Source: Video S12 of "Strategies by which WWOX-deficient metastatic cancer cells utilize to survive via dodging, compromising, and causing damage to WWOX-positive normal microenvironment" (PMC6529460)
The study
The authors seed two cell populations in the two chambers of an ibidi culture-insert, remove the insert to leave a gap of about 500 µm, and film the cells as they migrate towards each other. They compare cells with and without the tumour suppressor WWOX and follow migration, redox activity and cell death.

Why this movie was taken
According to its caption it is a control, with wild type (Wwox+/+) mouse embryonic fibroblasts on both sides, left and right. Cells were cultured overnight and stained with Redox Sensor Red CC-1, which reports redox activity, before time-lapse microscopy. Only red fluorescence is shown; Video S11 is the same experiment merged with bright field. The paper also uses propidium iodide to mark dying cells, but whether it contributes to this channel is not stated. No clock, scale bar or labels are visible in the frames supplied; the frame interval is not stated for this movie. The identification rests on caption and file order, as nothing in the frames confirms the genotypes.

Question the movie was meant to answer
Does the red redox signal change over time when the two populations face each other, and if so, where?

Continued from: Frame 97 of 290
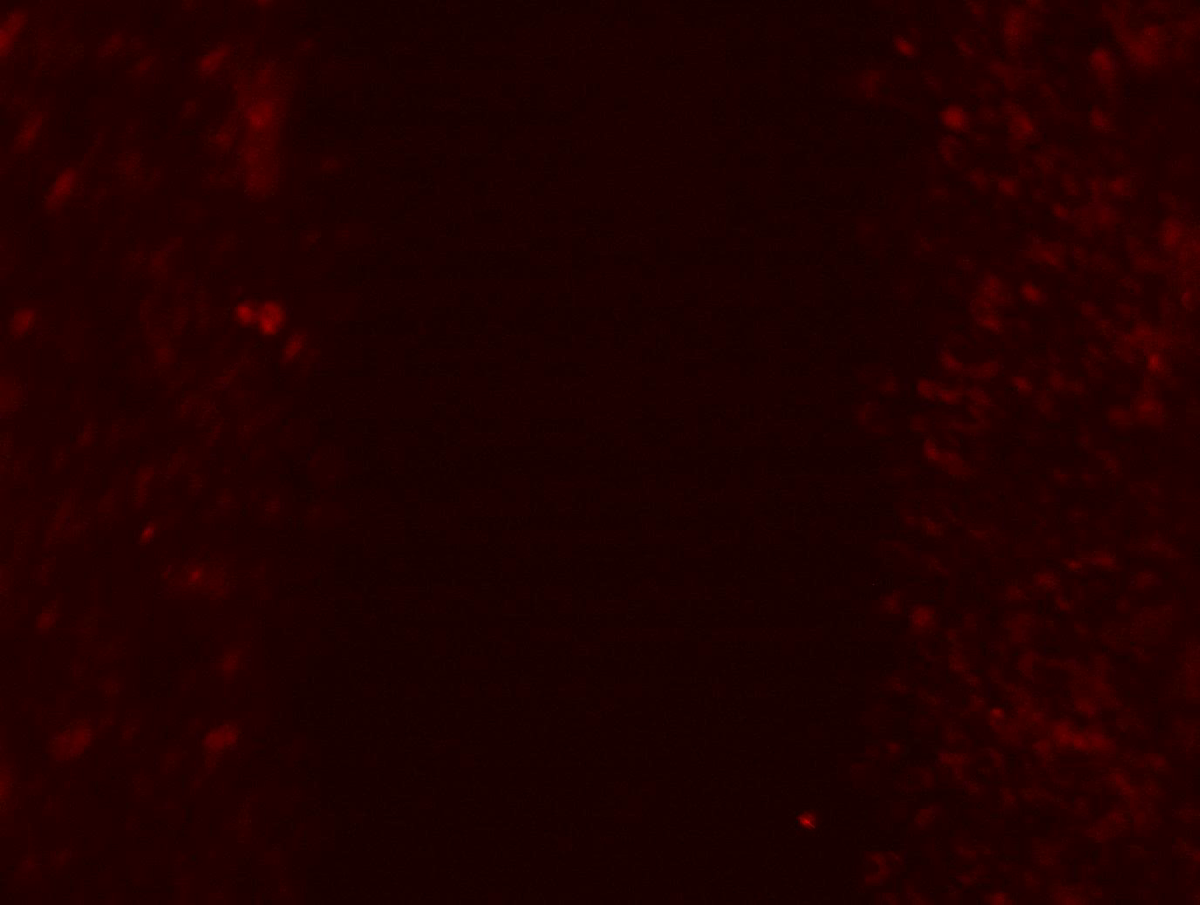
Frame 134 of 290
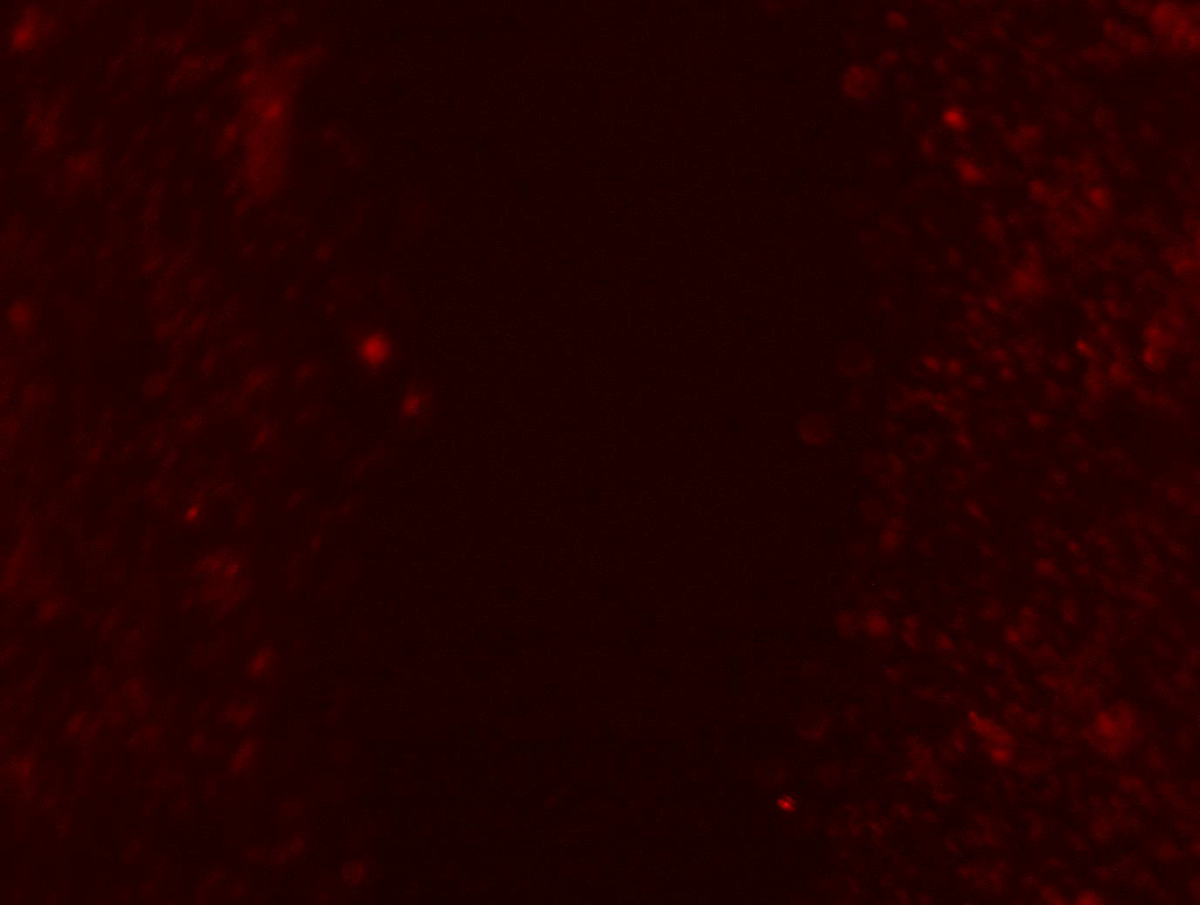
Both fibroblast sheets keep crawling inward at about the same pace, each gaining roughly one and a half cell diameters, and the gap narrows to about three fifths of its first width. The first sheet's front becomes uneven as some cells gain several cell diameters, and a small bright marker well behind it also drifts gapward, so followers move too. The facing sheet is still led by dim, often ring-like cells, probably with thin cytoplasm and organelles around a darker nucleus.

At the first front, the large merged body separates from two smaller, dim round cells and by frame 104 has spread flat. It then crawls gapward with its oblique neighbour, both with ruffled edges in bright field, so this is living migration and not a dead body carried along. Its dye signal elongates and dims as it spreads, then draws into a compact disc by the end although the cell is still flat. Dye therefore probably clusters around the nucleus, and brightness can change without rounding or proven oxidation.

The stray body in the gap stays put until a facing cell reaches it, then shifts ahead with that cell, pushed or carried. No continuous redox band forms at either edge; bright cells remain scattered.

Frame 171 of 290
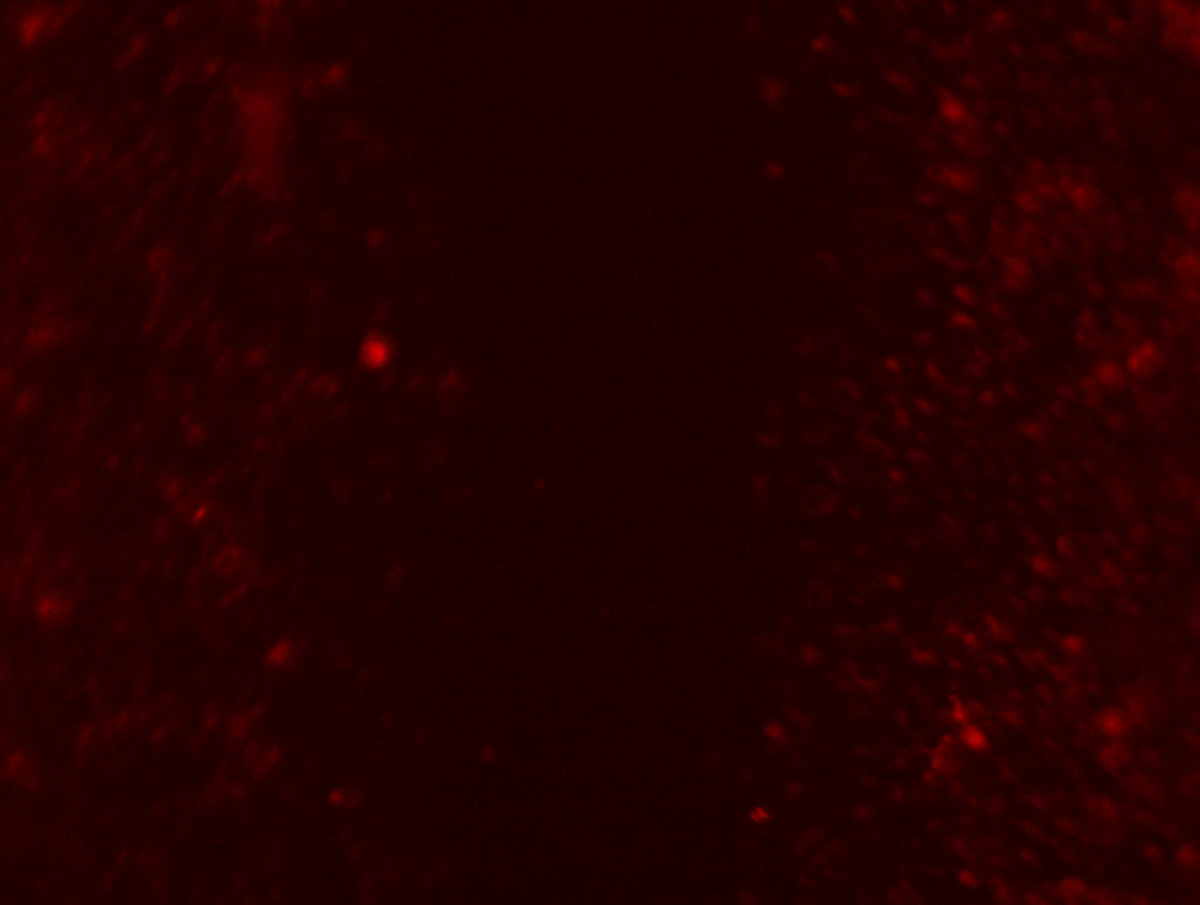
Both fibroblast sheets keep invading at a similar overall pace, and less than half the gap remains. At the facing front, several leaders round up with a visible plate and split into pairs at frames 134–138, then flatten and move on. This explains leaders that alternate between a faint ring and a compact body: the change is cell division and respreading, not sustained oxidation, and division adds cells at the front. A group well behind that front also brightens; it holds a shrunken, refractile body beside a flat cell, so damaged material contributes to local signal.

In the first sheet, the large bright cell stops. Bright field shows it drawing in its processes onto thin retraction fibres and becoming a true sphere by frames 157–162, still round at the end without dividing. Its neighbour rounds briefly at frame 157, then spreads and moves ahead. Such long rounding fits arrested mitosis after the earlier failed division, but weak adhesion or damage remain possible.

The stray body again shifts with arriving facing cells. A small dark body drops into view ahead of the first front and then stays nearly put, probably settled debris or a dead cell. The sheets have not met, so contact cannot explain these changes.

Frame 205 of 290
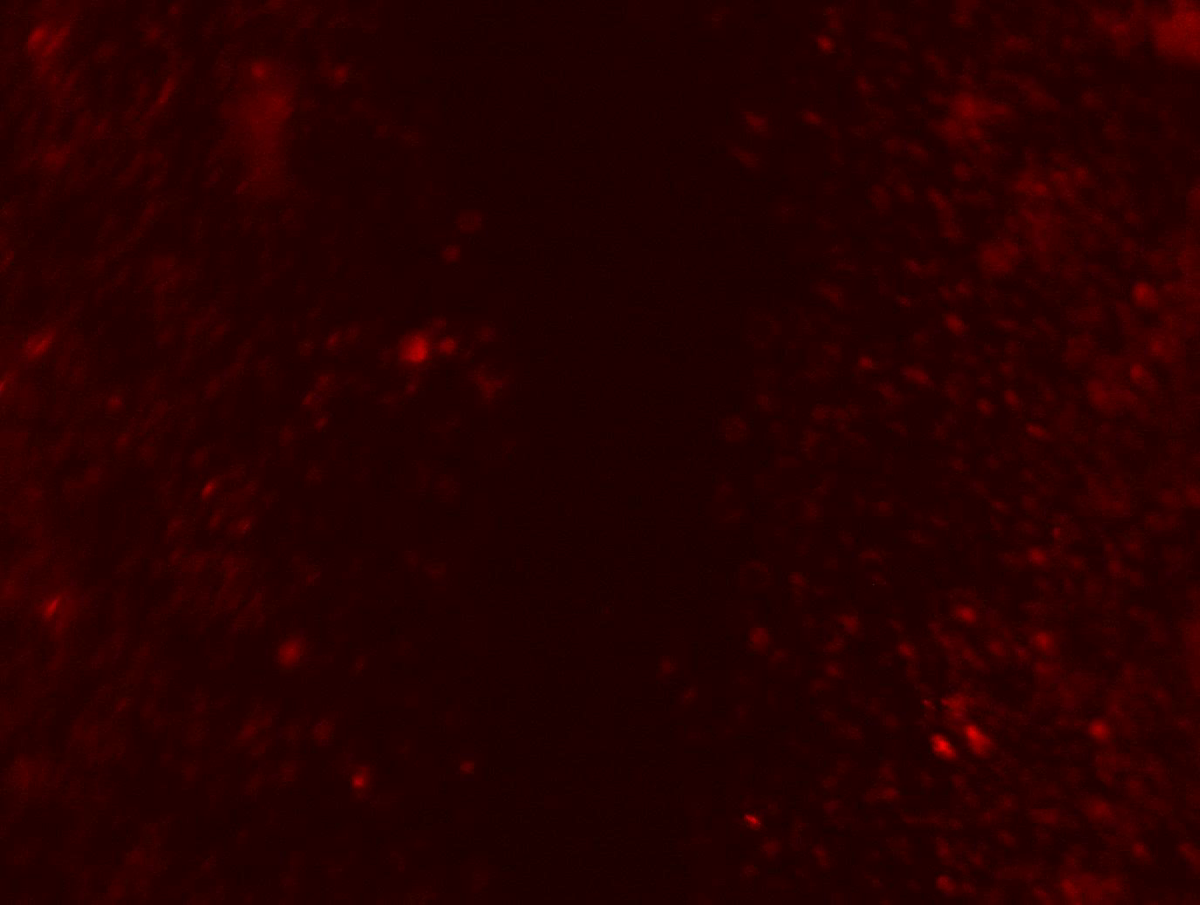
Both fibroblast sheets keep crawling inward and about a third of the gap remains, with faint cells in the lead. A dim pair low on the facing edge gains more ground than its neighbours, while other leaders advance about a cell diameter. Division continues here too: at the first front a faint rounded cell appears ahead of the bright disc at frame 205 beside a small granular body, which accounts for the two spots seen there.

The bright disc, a sphere until about frame 194, starts to flatten again by frames 199–205 and shifts gapward without having divided. Respreading after long rounding argues against death and fits exit from mitosis without cleavage, though no nuclear marker confirms it. A small granular body settles against its gapward side from frame 186, compacts and brightens. Because it arrives beside the intact sphere, it is more likely a separate shrunken cell or fragment than a bleb.

Well behind the facing front, a body compacts and brightens beside an already bright cell. In bright field the first is shrunken and refractile and the second flat, so they are not daughters. No redox band forms at either edge.

The small dark body in the gap shifts back towards the first sheet as its cells arrive, so they may be pulling it.

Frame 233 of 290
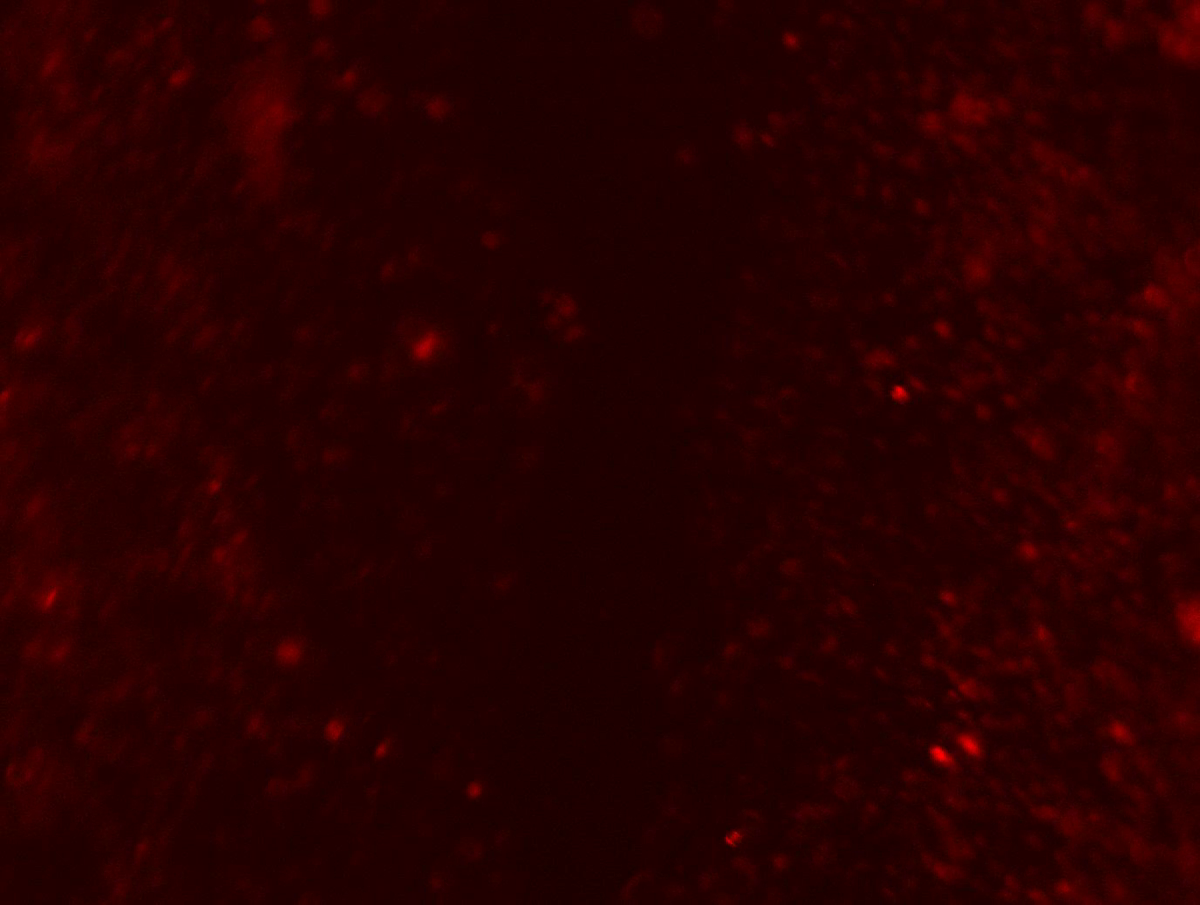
Faint fibroblasts lead both sheets farther into the gap, which is now a narrow strip about a quarter of its first width, with no obvious contact across it. The small body beside the bright disc travels several cell diameters gapward. In bright field it stays compact and granular and rides beside or on a pointed leader; that leader's neighbour then rounds at frame 229 and divides, so the final group of spots is two daughters plus the small body. It is thus a passenger of migrating cells rather than a crawling, spreading cell.

The bright disc barely moves and flattens into a broad cell with dye spreading from its centre, which explains its oblique, blurred outline and suggests it is alive.

In the facing sheet, an upper cell crawls clear of its neighbours. Several rows back a compact bright body brightens strongly late in the interval; it was already there as a small granular body, so this is neither rounding before mitosis nor a whole cell condensing now. Oxidation, dye binding or propidium iodide in dying material could each explain it. The bright pair deeper in persists, and a large, blurred patch brightens far behind the front. Dye signal therefore still changes at scattered spots rather than in a band at the approaching fronts.

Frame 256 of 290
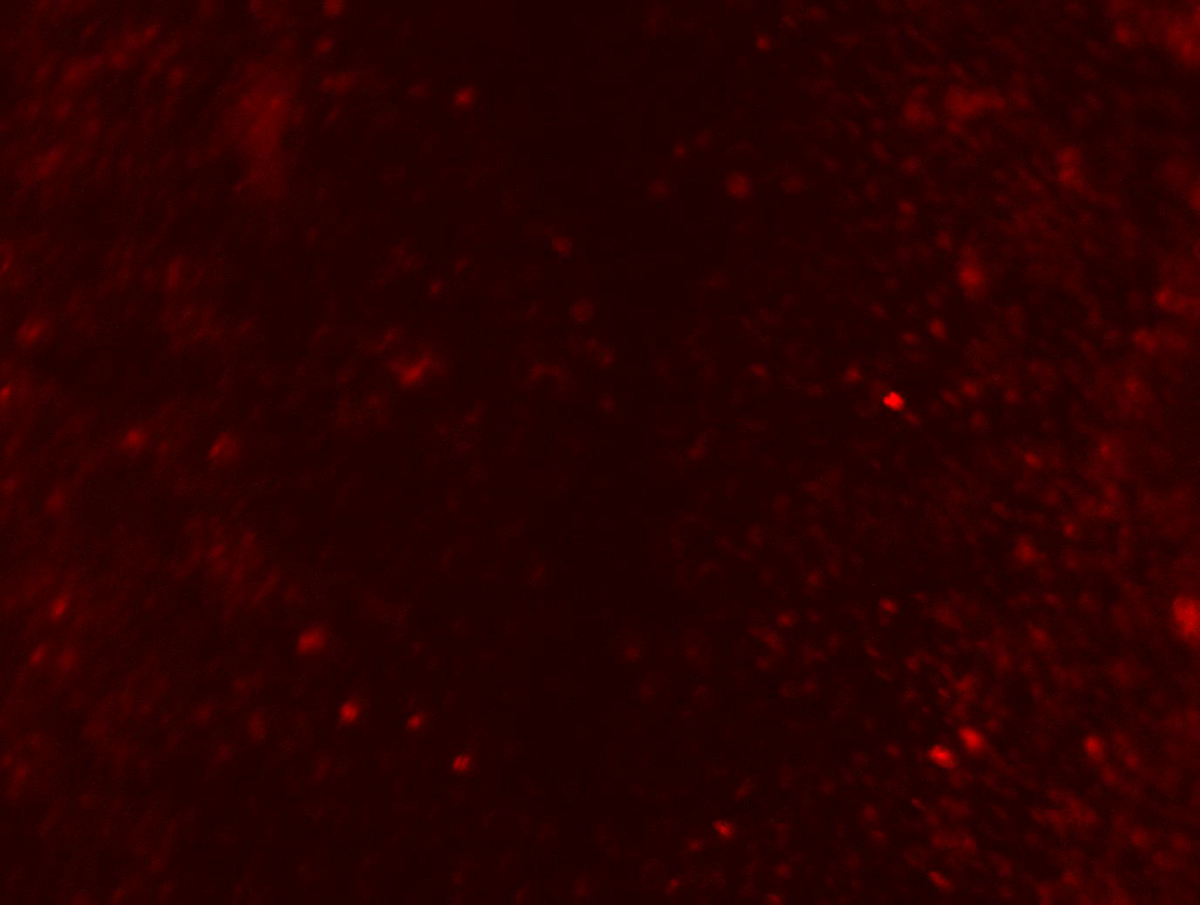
Faint fibroblasts keep bringing the two sheets together, leaving a thin strip that is narrowest in its lower half and widest at the top, with no clear contact, though thin lamellae could already touch. On the first side, a dim leader crawls gapward, pauses, then moves on, as expected when protrusion waits for new adhesions and rear release. Low in that sheet, the brighter objects that move unequally are small, dark, shrunken bodies on the sheet in bright field. They are probably dead cells or debris carried by the living layer, so their drift does not show cells heading backwards.

A facing leader near the top is flat at frame 238 but by frame 244 has burst into a cluster of refractile blebs, which draws together into the disc-like body seen here. This resembles apoptosis, although a cell blebbed violently and respread earlier, so death is likely rather than proven.

The compact granular body in the facing sheet brightens early, then stays bright and almost stationary while neighbours divide around it. The first front's large bright cell remains flat, its dye an irregular central patch, as expected of a spread, living cell. Single cells also brighten deep in the first sheet, so even with the fronts this close, no redox band forms between them.

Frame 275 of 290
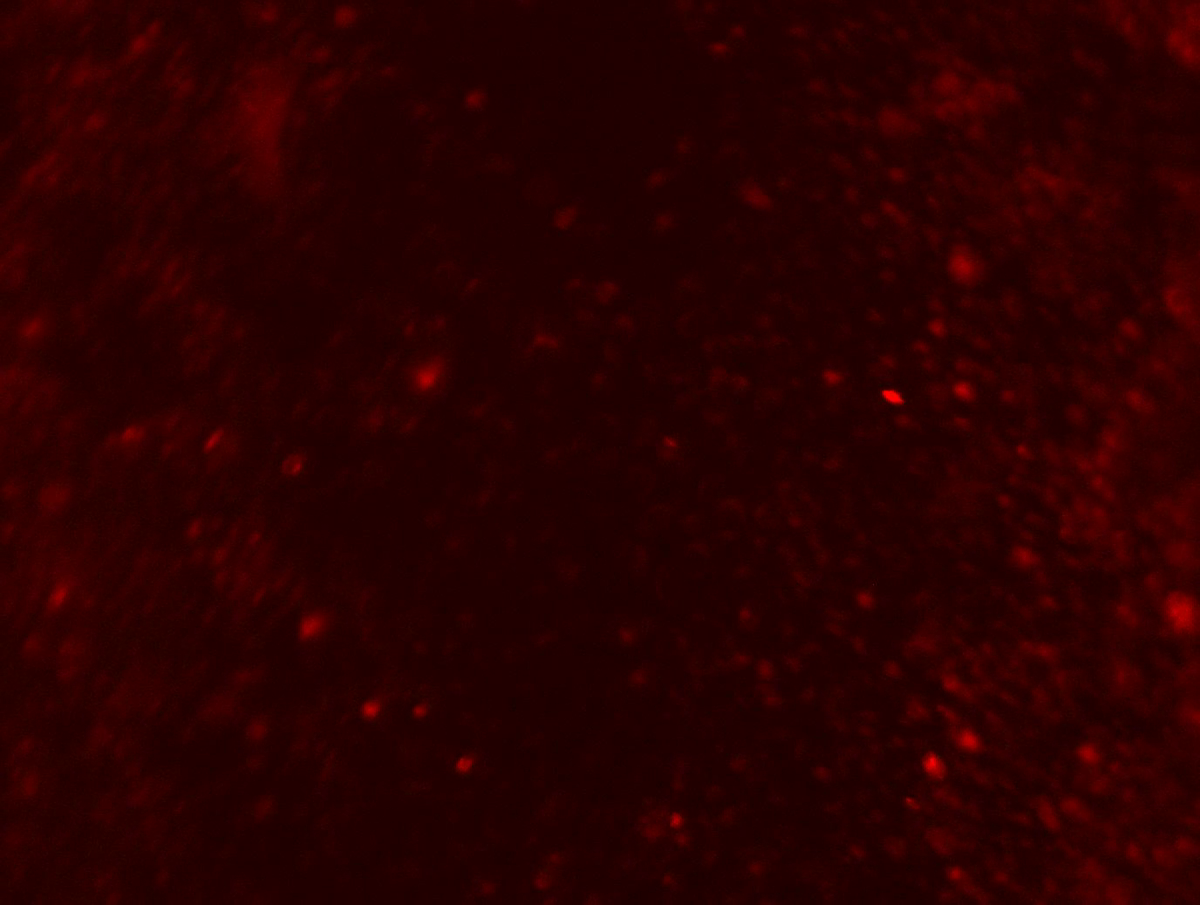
Dim fibroblasts close most of the remaining strip: by the end cells from both sides adjoin along its middle and lower parts, while a wedge at the top stays open. Their borders are hard to tell apart in dye signal, but bright field shows a nearly continuous layer, so contact is very likely. A facing leader near mid-height becomes more compact and brighter. The low bright spot is a small dense body among dividing cells rather than the organelles of a spreading leader. First-side leaders in the upper half move obliquely gapward.

The first front's irregular patch draws back into a compact shape while the cell itself remains flat, so dye gathers in its centre without full rounding. The bright granular body in the facing sheet stays in place but changes from compact to oblong. A refractile, shrunken body just behind it brightens. A new compact body appears late within the first sheet; it is small and dark in bright field, so a drifting dead cell or fragment is more likely than rounding.

Low in the first sheet, one shrunken body nears another that is almost stationary, without an obvious signal rise. Brightening remains scattered, with no redox band even where the sheets now adjoin.

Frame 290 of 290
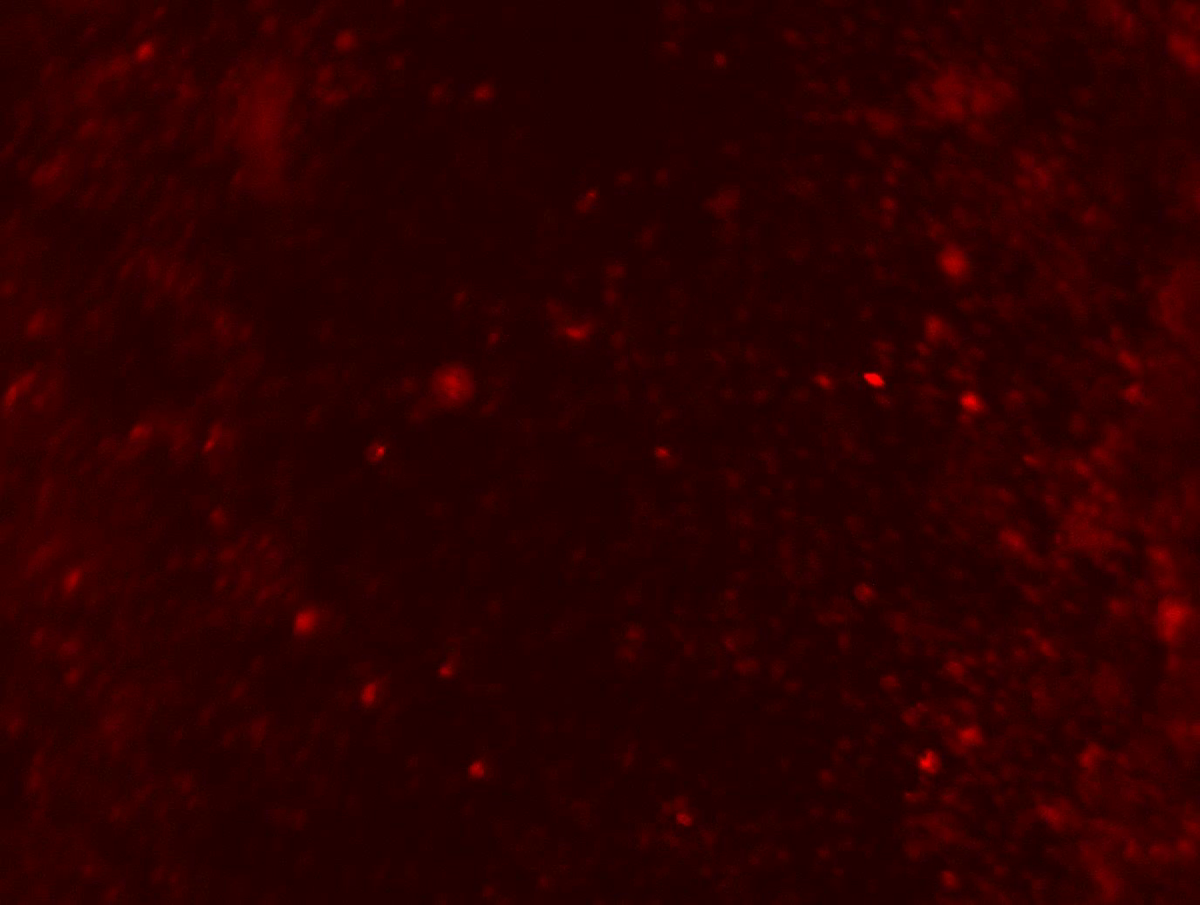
Dim fibroblasts from both sheets now mingle along most of the former strip, where their origins can hardly be told apart; only a wedge at the top remains open. A facing leader spreads and dims as it moves in. A first-side cell near the meeting line, probably the dim neighbour that long moved ahead of the bright one, rounds into a large sphere at frames 279–281 and by frame 283 has shattered into refractile blebs, with its dye gathered on one side. The faint disc and bright crescent are these two stages. This strongly resembles apoptosis, though seven frames cannot show whether it recovers.

The first front's large bright cell also rounds, into a sphere by frame 289, which is why its disc broadens. Its signal still follows shape, and having rounded and respread before, it is probably viable.

The small dark body in the first sheet makes two hops gapward with a pause between, which suits debris or a dead cell moved by the layer beneath. The shrunken bodies low in that sheet separate for the same reason; contact inhibition of locomotion need not be invoked. The granular facing body creeps gapward and the refractile one behind it brightens. To the end, signal changes at scattered spots, with no band where the populations meet.

